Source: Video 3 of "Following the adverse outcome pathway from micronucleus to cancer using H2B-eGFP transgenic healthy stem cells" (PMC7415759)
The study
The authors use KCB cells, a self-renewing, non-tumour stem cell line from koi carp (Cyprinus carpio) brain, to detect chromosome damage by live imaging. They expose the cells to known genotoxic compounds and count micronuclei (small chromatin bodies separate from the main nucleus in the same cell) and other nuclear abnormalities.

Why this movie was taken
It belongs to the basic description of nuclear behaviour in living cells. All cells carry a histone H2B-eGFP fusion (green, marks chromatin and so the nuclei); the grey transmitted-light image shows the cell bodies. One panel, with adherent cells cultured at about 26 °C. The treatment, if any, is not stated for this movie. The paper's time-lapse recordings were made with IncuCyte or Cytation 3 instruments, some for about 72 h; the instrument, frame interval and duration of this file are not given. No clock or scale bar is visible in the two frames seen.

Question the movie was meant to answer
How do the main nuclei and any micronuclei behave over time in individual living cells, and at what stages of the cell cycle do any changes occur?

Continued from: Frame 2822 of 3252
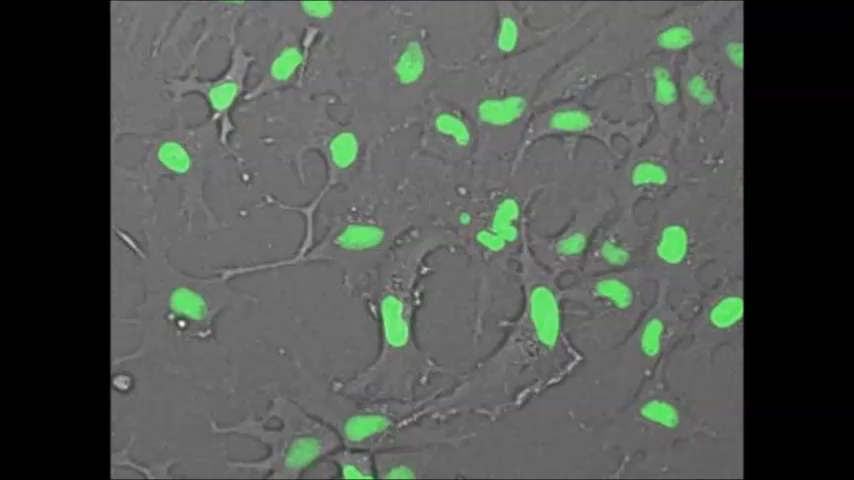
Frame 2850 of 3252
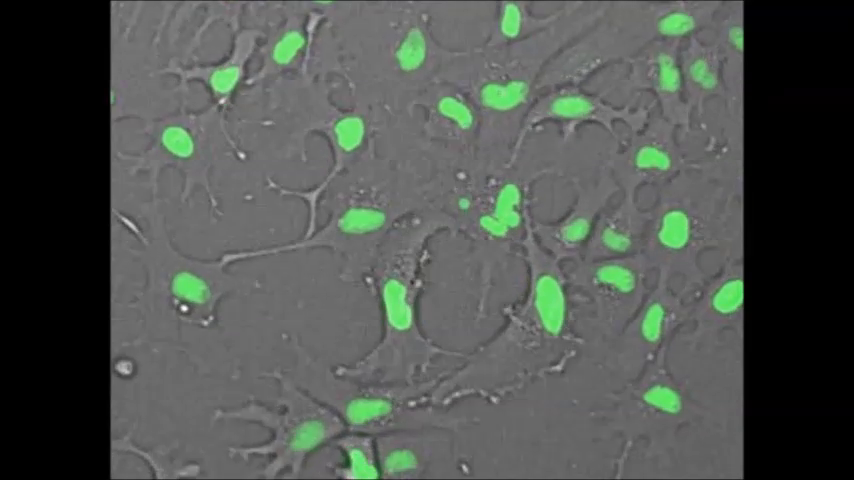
The oval-nucleus daughter keeps her lamella but keeps rebuilding its edge. Her ruffled margin breaks into thick segments and then largely rejoins, while the part folded back toward her body flattens and recedes. A bright ruffle also appears on her opposite side, next to a cluster of granules. This supports a living edge with local cycles of protrusion and retraction, probably driven by actin. Her sister keeps her nuclear indentation and sends a fine process toward her from the lower lamella.

The formerly strap-shaped cell nearly finishes withdrawing its rear. The trailing process collapses to a thin, straight thread with a terminal bead, while the cell broadens its upper process. That fits rear contraction against one last adhesion.

The micronucleus candidate stays round and perhaps lies slightly farther from its parent, whose small lower lobe remains attached. It has therefore neither rejoined nor been visibly lost. Nearby bean-shaped nuclei change their notches, consistent with interphase deformation or rotation. No cell visibly enters mitosis.

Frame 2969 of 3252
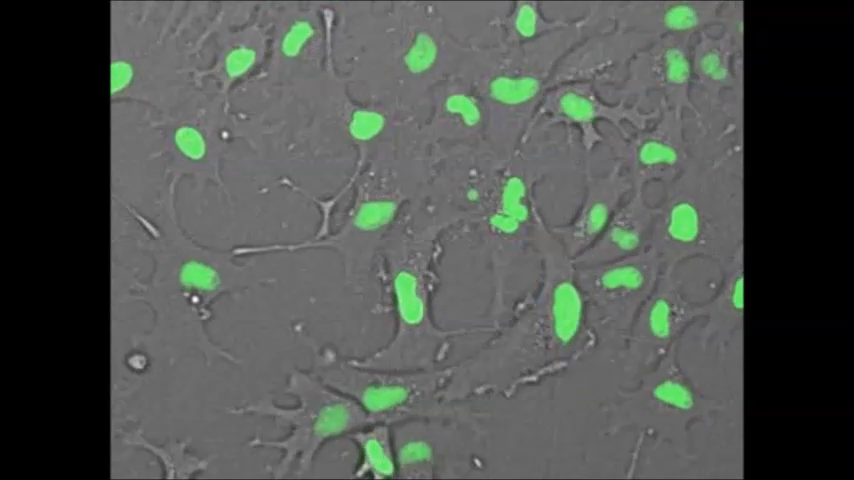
The formerly strap-shaped cell finally frees its rear. Its long beaded thread disappears, leaving only a short tail, while the cell flattens and its tapered nucleus becomes a smooth oval. This fits loss of the last adhesion, with the tension on the nucleus easing as the cell re-spreads. A bead remains nearby, but could be residue or debris.

The micronucleus candidate keeps its round shape but parts further from its parent: the gap to the nearest lobe grows from about one and a half to two and a half of its own diameters. The lobes reorient and the body itself shifts away, so the two no longer move as a unit. Cytoplasmic flow or cytoskeletal sorting within one cell could do this, but shared cytoplasm is less secure. Its H2B-eGFP also falls by about a sixth while dim neighbouring nuclei hold steady, perhaps because it rises out of focus; histone loss is possible but not shown. The lower lobe shows a cleaner gap from the main lobe, so these may be separate nuclear bodies, though a fine bridge could remain; the small rounded lobe above it is still attached.

The notched daughter extends her fine process into a straight thread toward her sister, whose ruffled margin thickens on the outer side as its inner part fades, suggesting protrusion is becoming more localized.

An upper neighbour shortens its elongated nucleus and broadens its lower branches, probably as contraction redistributes tension. No cell visibly enters mitosis.

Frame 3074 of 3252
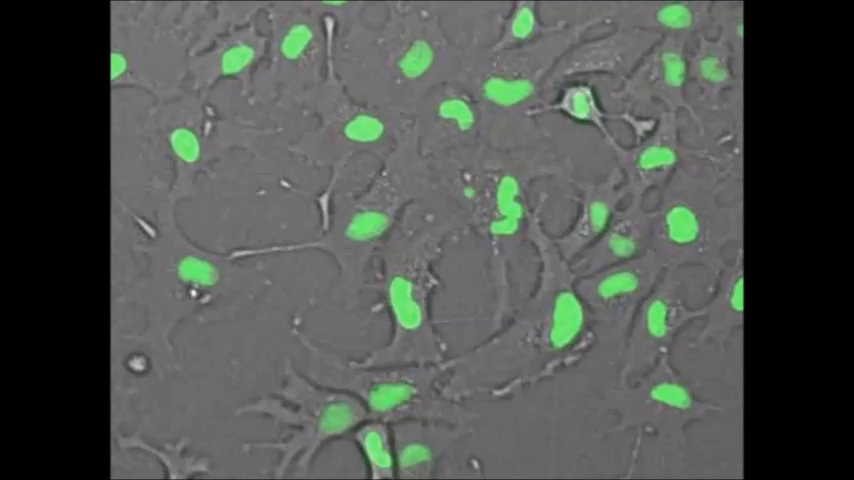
An upper branched cell appears to be entering mitosis. It first draws in its sheet and lower branches, and its chromatin turns patchy inside a still-oval nucleus; then the body thickens and brightens, and the chromatin shrinks to an angular mass and finally a narrow bar with faint H2B-eGFP haze around it. This order fits condensation, envelope breakdown and probably a metaphase plate seen edge-on. Thin processes still anchor the cell, so rounding is incomplete, as in the earlier division. Pyknosis remains possible until chromatids separate. If this is mitosis, the contraction I noted earlier in an upper neighbour was probably pre-mitotic.

The micronucleus candidate stays round and separate, showing no response to the nearby division. Its parent's lower lobe closes its gap and joins the main lobes in an L-shaped outline, weakening the idea of separate nuclear bodies, though contact or overlap would look the same.

The oval-nucleus daughter pulls her ruffled margin closer and her nucleus bends into a bean, probably as tension redistributes.

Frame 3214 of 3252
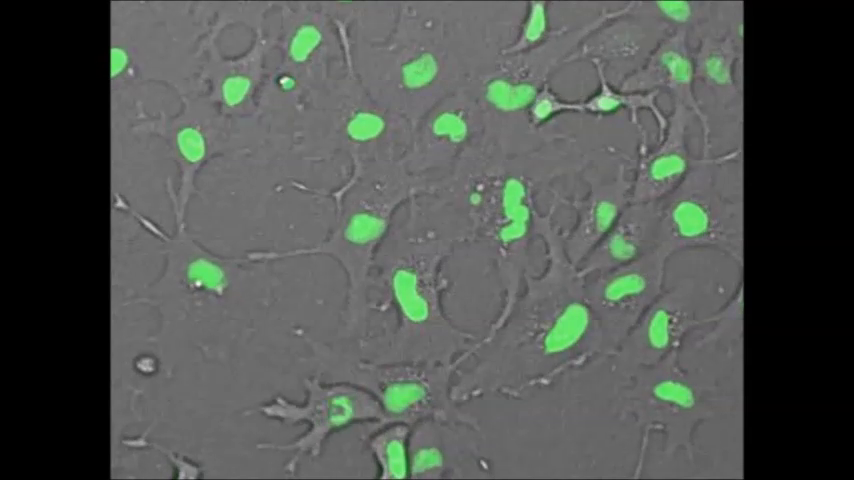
The upper branched cell completes its division, which rules out the pyknosis I left open. The chromatin bar gives way to two H2B-eGFP masses at opposite sides of the bright body, and cytokinesis quickly splits it. The daughters then move apart more slowly and flatten as their chromatin becomes compact oval nuclei. A stretched strand still joins them, probably a cytokinetic bridge, with no chromatin resolved in it. One daughter keeps the forked process, and no micronucleus is visible.

A lower branched cell probably now enters mitosis. It thickens and draws in its sheet while its nucleus turns patchy, then abruptly becomes a small broken ring with a dark centre. That fits chromosomes arranged around a spindle seen end-on in prometaphase, though apoptotic chromatin condensation could look similar.

The micronucleus candidate stays separate beside its still-joined, lobed parent. A small refractile H2B-eGFP body appears suddenly near an upper cell; it looks more like a drifting dead-cell fragment than a new micronucleus.

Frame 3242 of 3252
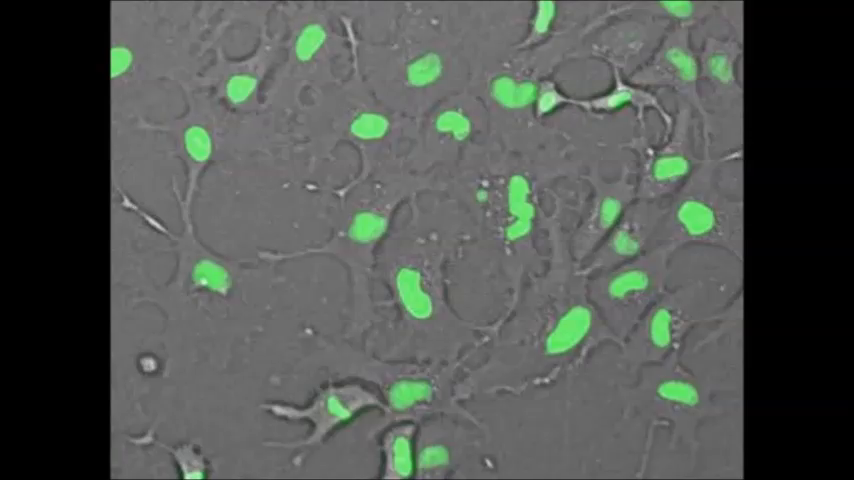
The lower branched cell moves from prometaphase to what is probably metaphase. Its broken chromatin ring first becomes a compact bar, then the bar tilts to a diagonal as the body brightens and draws in its short branches. The ring and bar are probably the same chromosomes seen end-on and then edge-on as the spindle turns, with kinetochore microtubules tightening their alignment. Fragmenting apoptotic chromatin would be unlikely to form one clean bar, so my apoptosis alternative weakens, but no chromatids have separated yet.

The upper daughters remain tied by their strand. The nucleus near the bean-shaped neighbour enlarges slightly, while its sister's elongates as her cytoplasm thickens along the strand. This fits early G1 nuclear expansion and re-spreading before abscission.

The micronucleus candidate stays round and separate beside its lobed parent, which has a sharper cleft but remains joined. The refractile H2B-eGFP body near the upper cell vanishes as abruptly as it arrived, supporting drifting debris.

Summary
KCB cells alternate between long, motile interphases and brief mitoses, while H2B-eGFP reports how chromatin is packaged. Times are frame numbers because no clock is visible; each recorded image is held for about 15 frames, so finer timing is not resolved. At frame 1, one broad cell holds a large and a smaller nucleus. They turn and pack together, probably under cytoskeletal forces, then condense together by 757. They form one metaphase-like bar (769–799), which divides by 829 into two similar masses. The daughters stay joined by a fine, bead-bearing thread, which lets go of one of them only near 2400.

A neighbouring cell has a lobed nucleus and never visibly divides. Between 1653 and 1954 it sheds a small round chromatin body, which persists to 3242. Other cells divide by 757, by 1954 and between 2969 and 3214; another probably reaches metaphase by 3242. Dividing cells contract without rounding fully, and daughters re-spread. Interphase nuclei repeatedly bend, stretch and recover, probably as adhesion and contractility change; one daughter of the 1954 division is squeezed to a rod by 2640 and recovers by 2969.

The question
The movie answers this partly. Ordinary nuclei persist and deform in interphase, condense, segregate and re-form, with no micronucleus resolved in the divisions seen (757, 1009, 1954, 3214). Two changes in nuclear number occur at different stages. The broad cell's smaller nucleus, large for a classical micronucleus, apparently joins the main chromosome set through mitosis (757–1009). The lobed nucleus buds a micronucleus candidate without visible mitosis (1653–1954). This body comes close to its parent (about 2300–2600), parts again without rejoining, and by 2969 lies about two and a half of its own diameters away, slightly dimmer. Early joint movement supports shared cytoplasm, but the later parting weakens it and no cell border is resolved. In HeLa cells, most micronuclei likewise persist and a minority are reincorporated at mitosis (PMC7502055). Saturated H2B-eGFP can hide bridges, the first nuclei's origin was not seen, and the treatment is unknown, so neither cause nor frequency can be judged.

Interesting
1. *Mitosis may reunite separated nuclei.* One spindle probably captured both chromosome sets (757–1009). The daughters' nuclei are about 1.7 times the median nuclear area at 1009, which suggests raised ploidy, though brightness and flattening exaggerate size. I am fairly confident they merged, but not that each daughter is genetically balanced. Unsaturated imaging with tubulin and centromere markers, then chromosome counts in the daughters, would test this.

2. *A lobed nucleus buds while its cell does not divide.* Interphase nuclear buds also form in HeLa cells under replication stress (PMC2851613). Here the cause could be weak lamina, DNA damage or polyploidy with cell-cycle arrest. I am fairly confident of budding and unsure of the cause. A cytoplasmic or membrane marker, a FUCCI cell-cycle reporter, lamin and γH2AX staining, and a nuclear-import reporter would test shared cytoplasm, arrest, damage and envelope integrity.

3. *Daughters stay tethered long after division, and one reels in the remnant.* The bead first lies near the oval-nucleus daughter, then travels along a thread to her sister (about 2300–2450) and is lost from view. It could be a midbody remnant carrying signals or just trapped cytoplasm. I am fairly confident of directed retrieval, but not of its identity or uptake. Labelled MKLP1 or CEP55 with a membrane marker would test both.

